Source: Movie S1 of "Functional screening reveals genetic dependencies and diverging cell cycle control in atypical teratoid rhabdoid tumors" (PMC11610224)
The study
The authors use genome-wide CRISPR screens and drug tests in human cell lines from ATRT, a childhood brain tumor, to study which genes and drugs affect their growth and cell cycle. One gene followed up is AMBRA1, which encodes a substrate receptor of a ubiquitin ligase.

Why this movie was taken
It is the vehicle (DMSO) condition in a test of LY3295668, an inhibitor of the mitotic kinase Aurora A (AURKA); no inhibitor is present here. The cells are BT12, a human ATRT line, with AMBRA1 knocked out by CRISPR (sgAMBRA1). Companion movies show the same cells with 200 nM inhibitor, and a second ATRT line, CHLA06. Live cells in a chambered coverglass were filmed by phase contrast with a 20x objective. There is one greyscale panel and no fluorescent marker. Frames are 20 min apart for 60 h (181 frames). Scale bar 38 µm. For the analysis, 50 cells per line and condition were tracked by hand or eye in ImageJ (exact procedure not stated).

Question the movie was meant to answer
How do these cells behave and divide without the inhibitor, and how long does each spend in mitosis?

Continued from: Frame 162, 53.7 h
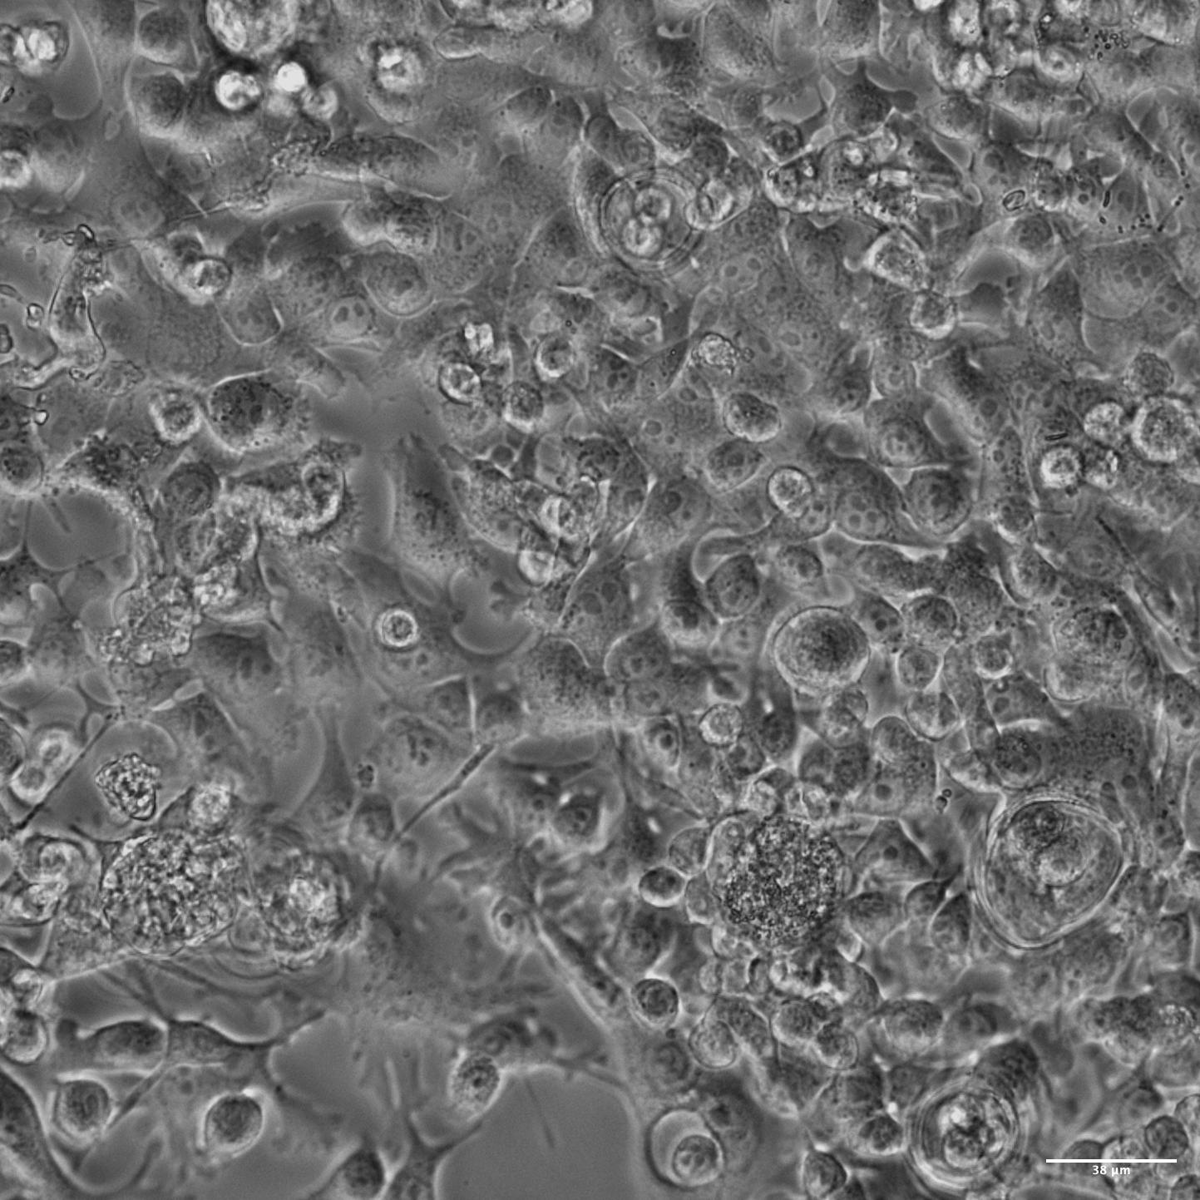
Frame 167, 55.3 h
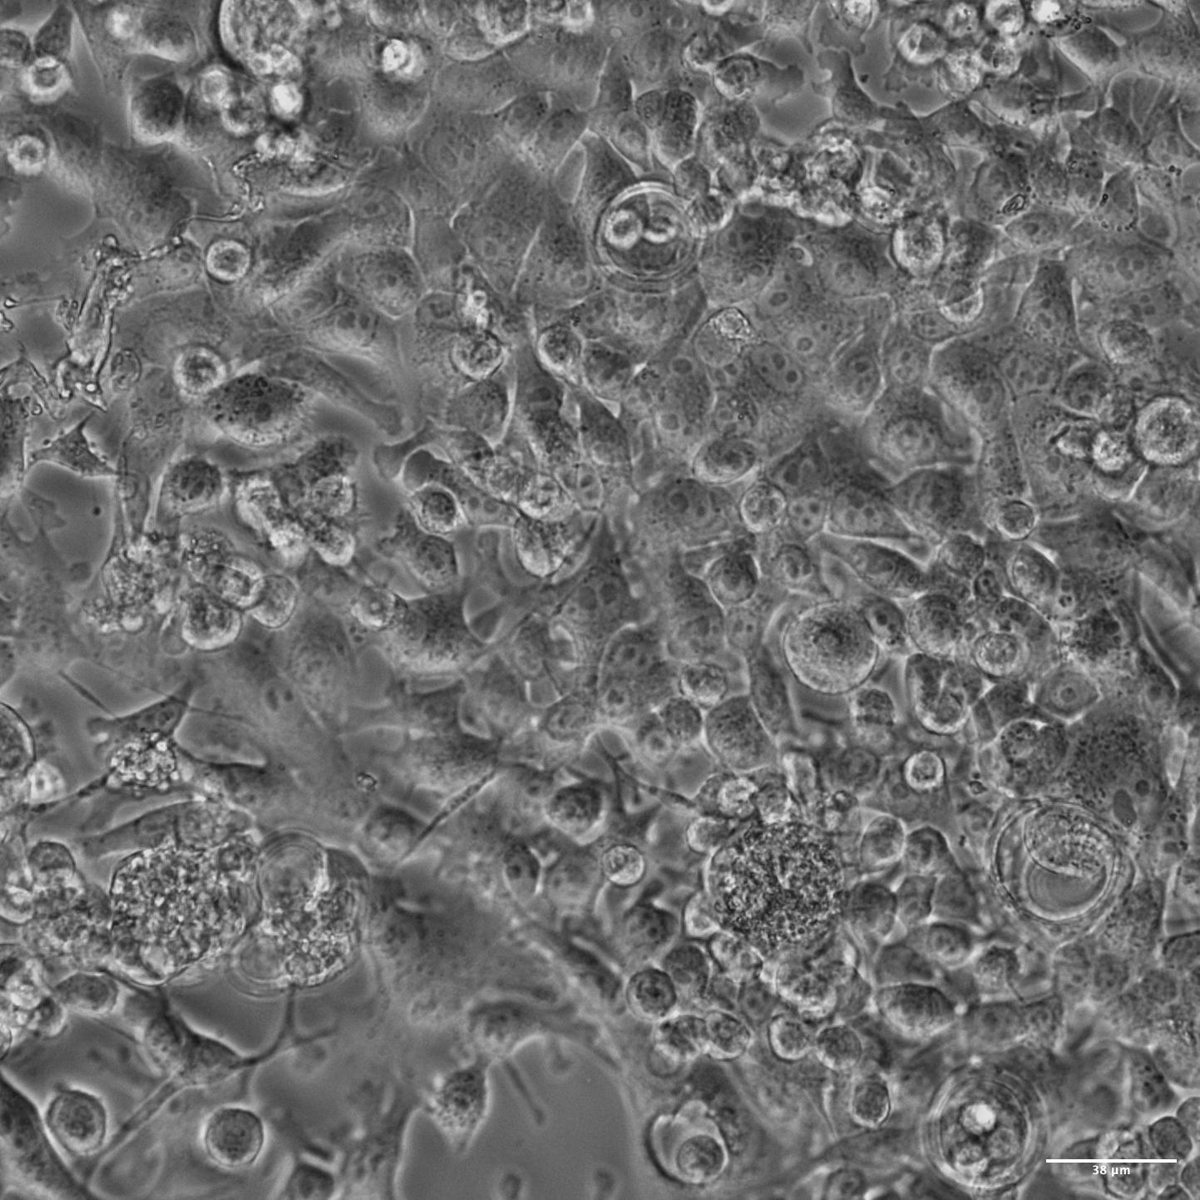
The elongated granular cell beside the open gap divides. Still spread at 54.0 h, it is a smooth sphere by 54.3 h, and at 54.7 h two smaller rounded bodies lie against each other in its place. They remain paired at 55.0 h and begin to regain cell corners by 55.3 h. Rounding to apparent separation within about 40 min fits working Aurora A and a bipolar spindle, and is brisk for human mitosis but typical of the divisions seen here. With 20 min sampling I see no plate or furrow, and a neighbour could account for one body.

The large enclosed chamber shrinks by 54.0–54.3 h, then at 55.3 h holds a clear space beneath a granular, curved body: another release and partial refill. The enclosed cell in the upper colony likewise develops a taut clear chamber around two refractile bodies, probably vacuolation or entosis, not daughters. At the left, the granular mass beside the vacuolated cell balloons clear blebs by 55.3 h, consistent with failing membrane or cortex.

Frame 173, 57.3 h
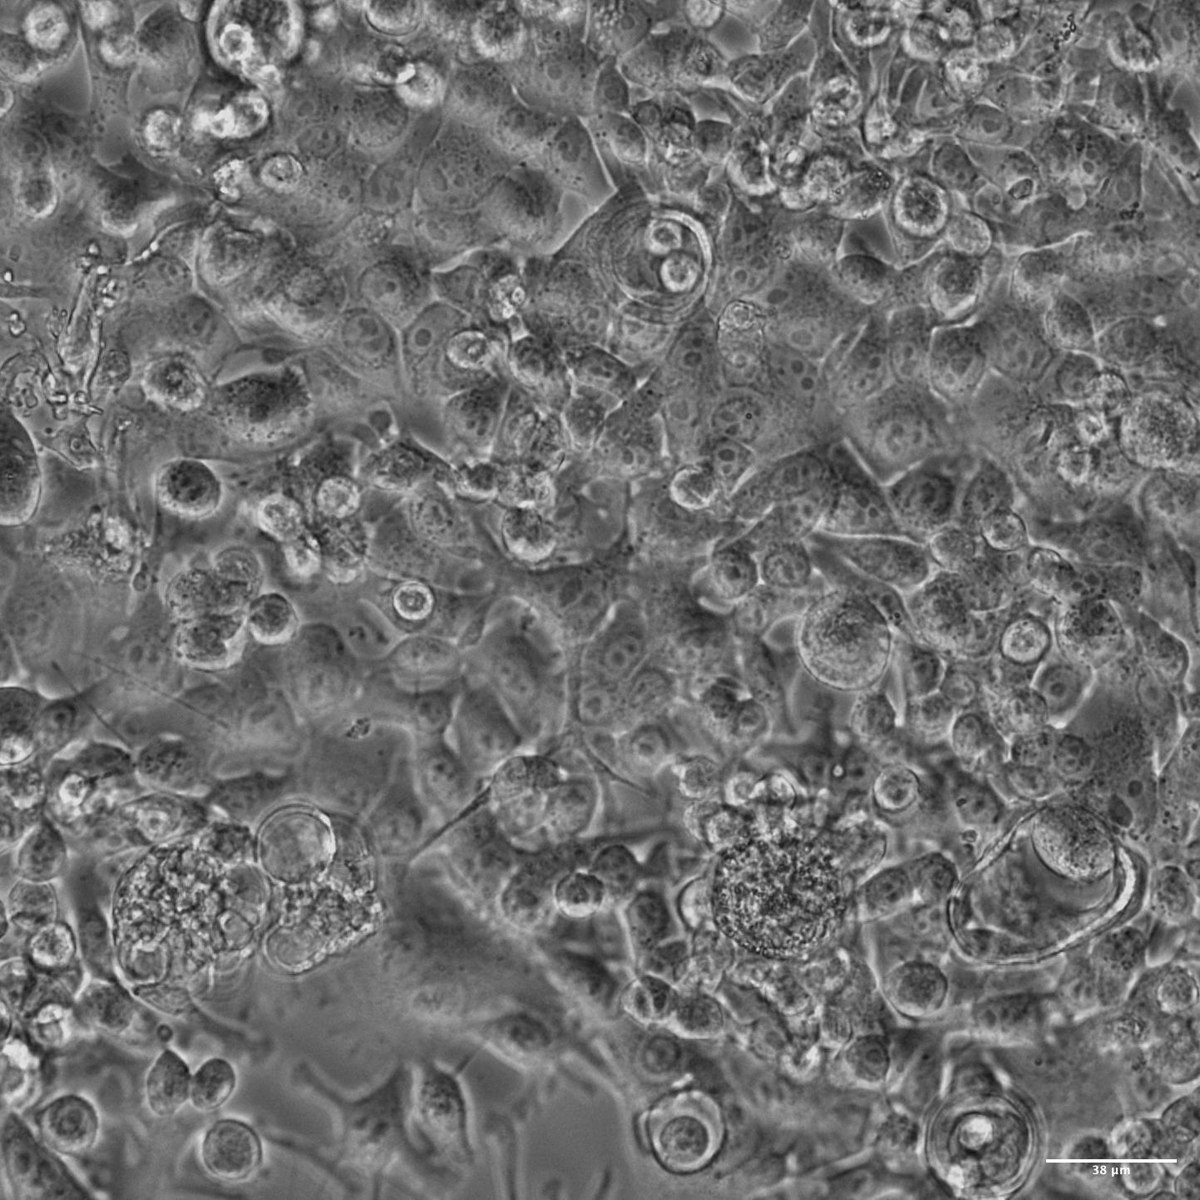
The cell at the edge of the lower-left gap divides within about 40 min. It still holds out long processes at 56.7 h, has drawn into a compact dome at 57.0 h, and at 57.3 h is two smooth, similar-sized bodies meeting at a narrow junction, probably late cytokinesis. The speed and symmetry fit a bipolar spindle with working Aurora A.

The large enclosed chamber expands from about 56.0 h, then becomes a broad, irregular bowl with its granular body lodged at one side. Its wall seems slacker than when it was taut, so the host is probably deforming around fluid. Near the lower edge, the lobed vacuole in the very large flat cell fuses into one complete ring around the round body by 57.3 h, favouring entosis there over simple vacuolation.

In the degenerating mass at the left, one clear bleb rounds into a sharply bounded sphere, consistent with osmotic swelling and weakened cortex. The granular cell above disperses by 55.7 h, and elongated neighbours later occupy the area. A compact, refractile round cell stays uncleaved from 56.0 h; detachment or death is as plausible as mitosis.

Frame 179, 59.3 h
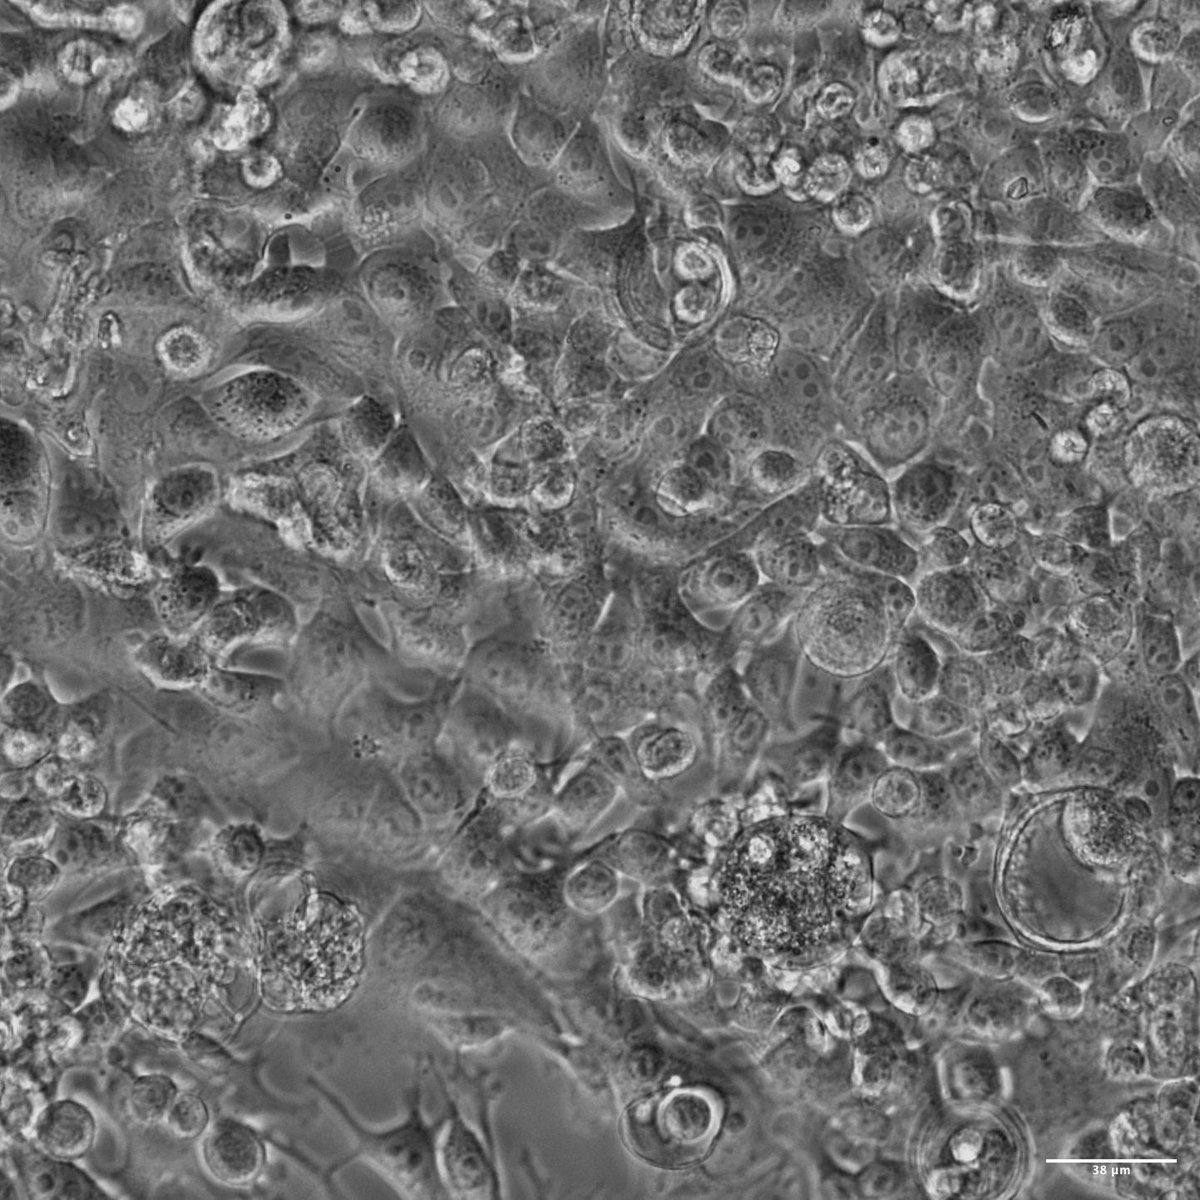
Cells that had been rounded mostly re-form adhesions over this interval. In the cluster above the left gap, piled cells stay round until about 58.0 h, then broaden, gain corners and flatten together by 59.3 h. A smooth round neighbour becomes angular from 58.3 h. The compact refractile cell loses its bright edge after 58.0 h and appears to respread uncleaved, so death now looks unlikely; reattachment fits best.

A spread cell beside the open gap may have divided: it compacts around 57.7 h, two bodies abut at 58.0 h, and flat cells occupy the site from 58.3 h. That is very fast for mitosis, so brief contraction or a neighbour remains possible. The narrow-junction pair stays round but uncoupled in shape, neither confirming nor excluding cytokinesis.

The slack enclosed chamber becomes taut and rounded by 58.7 h, probably as wall tension or fluid pressure recovers. The degenerating mass's clear sphere collapses while its neighbour compacts into a granular ball. The large granular cell on the lower colony gains internal bodies, suggesting vacuolation or engulfment.

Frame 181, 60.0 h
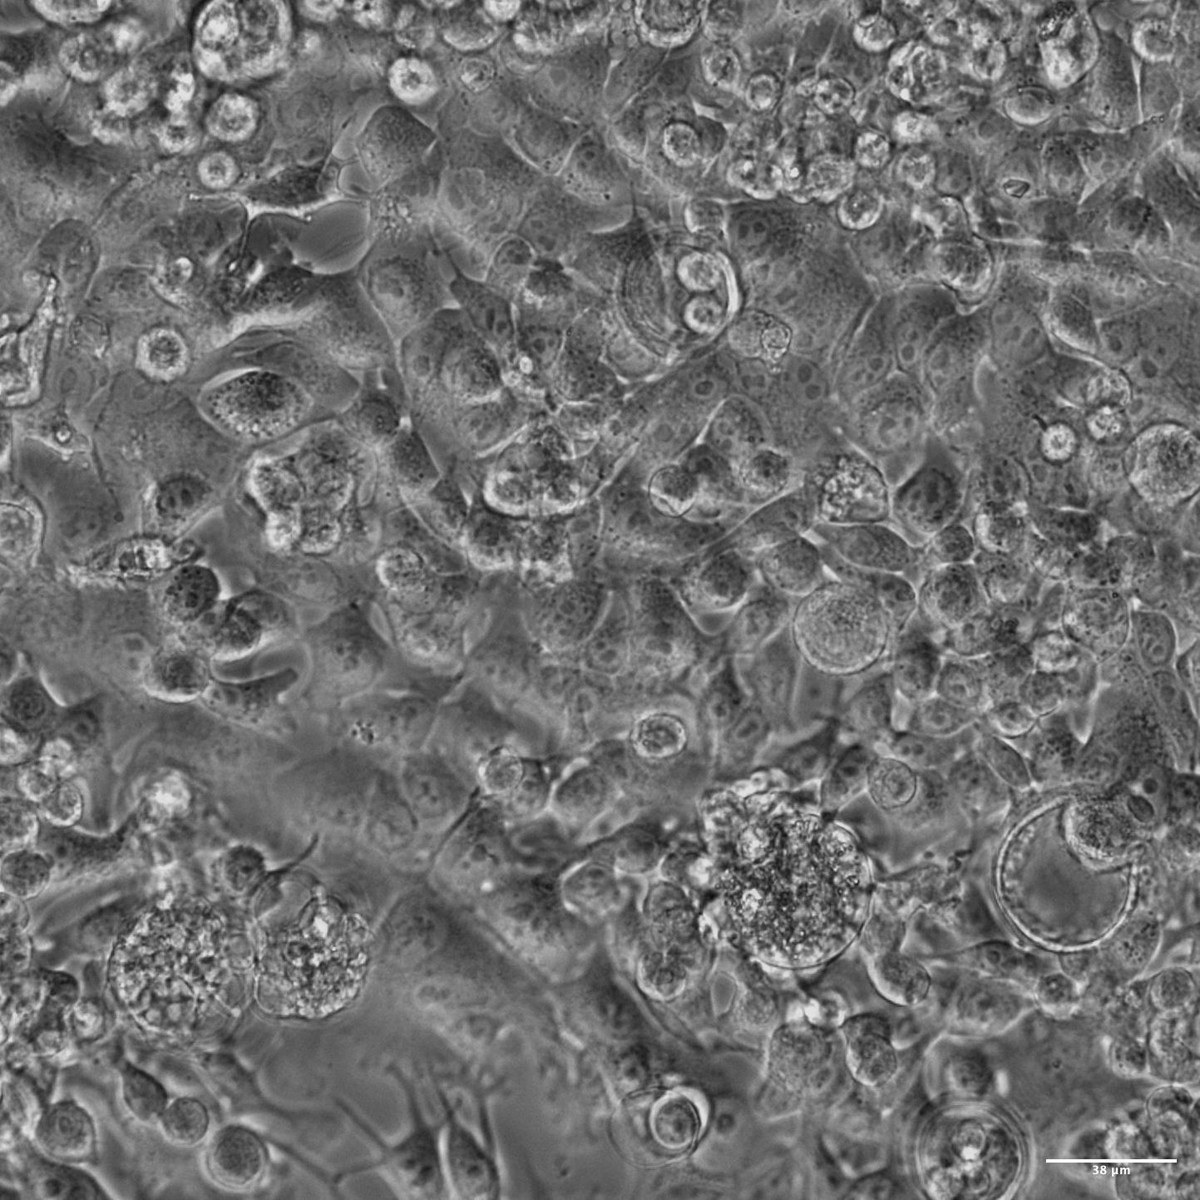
The sheet is under enough tension to tear locally even near confluence. Above the left gap, cells that had flattened together pull apart by 59.7 h, drawing bright, taut edges and a thin strand, and by 60.0 h a smooth, rounded clear area lies between them. Actomyosin pull probably exceeded local adhesion, although the clear area could instead be a large bleb or thin lamella.

Below it, an elongated refractile mass draws into a compact, lobed cluster, probably degenerating cells contracting together, without the paired outcome of division. One member of the narrow-junction pair becomes teardrop-shaped while the other stays round, as respreading daughters would. The enclosed chamber stays taut and the ringed cell remains enclosed. The large round cell in the lower colony is still round and uncleaved, as it was at the start.

I see no convincing new cleavage. The movie closes with many divisions that passed from spread cell to two daughters in about 40–80 min, supporting working Aurora A; 20 min sampling limits the precision.

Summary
BT12 cells lacking AMBRA1 grew from scattered clumps covering about a quarter of the field (0 h) to an almost confluent, partly piled-up sheet (60 h). Repeated divisions drove much of this, though immigration contributes and the movie cannot isolate AMBRA1's effect. Elsewhere, AMBRA1 controls the stability of D-type cyclins (PMC12101500), so its loss should ease S-phase entry; Aurora A, uninhibited here, then supports bipolar mitosis.

Adhesion shaped the colony. Cells alternated between clumping and crawling out on broad, club-ended lamellae; the upper clump opened by 21–23 h, colonies bridged by about 39 h and were sealing at 44 h, while contraction reopened gaps at 46 and 50 h. From 3.3 h onward, spread cells repeatedly drew into a dome, split in two and respread.

Death ran alongside: cells blebbed and condensed at 10–12 h and 44–45 h, probably by apoptosis, and a spread cell shrivelled at 52–53 h. Large granular cells persisted for many hours, and fluid-filled or cell-in-cell compartments swelled and collapsed.

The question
Largely yes. Without inhibitor, the cells stay motile, crowd the field and divide repeatedly. In 17 well-resolved sequences, the time from the last spread frame to the first waist or pair was 40 min in 12, 60 min in four and about 80 min in one. Clear examples start at 3.3, 12.3 (two cells), 17.3, 26.7, 29.0, 36.7, 37.3, 43.7, 54.0 and 56.7 h. A cleavage waist shows at 29.7 and 33.7 h, and daughters formed at 37.3 h show interphase nuclei by about 39 h. Most outcomes are two similar daughters, consistent with working Aurora A; one cell at 47.0–47.3 h may have given three.

These times carry a 20 min sampling error, begin at rounding rather than nuclear envelope breakdown, and favour isolated cells, so they are not a population average; crowding hides many events. Some cells stayed round for hours uncleaved, so rounding alone overestimates mitosis. Judging the drug needs the companion movies.

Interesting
1. A compartment in the lower colony appears by 28 h, then swells and collapses repeatedly to 60 h around a persistent body, ending as a wide chamber. Entosis, in which an inner cell is surrounded by a large vacuole (PMC10907354), or macropinocytic vacuolation could explain it; I am confident of the volume cycling, not the mechanism. Membrane dye, fluid-phase dextran, and ROCK or PIKfyve inhibition would help separate them.

2. Granular, vacuolated cells resist clearance: one in the lower colony seems to occupy its site from 0 to 60 h and enlarges to about 50 µm. This could be slow non-apoptotic death or defective lysosomal turnover, notable because AMBRA1 also has roles in autophagy (PMC10665379). Confidence is moderate for persistence, low for cause. Test viability, LC3 and lysosomal dyes, with AMBRA1-intact and rescued cells.

3. Two cells never divide in 60 h. A very large flat cell keeps one prominent nucleus and from about 52 h encloses a small round cell beside it. A round cell about 26 µm across stays uncleaved throughout, yet shows a nucleolus at 28–43 h, so it is not arrested in mitosis. Both may be polyploid or senescent; confidence in their identity is good, in cause low. DNA content, EdU and p21 staining with nuclear tracking would test this.

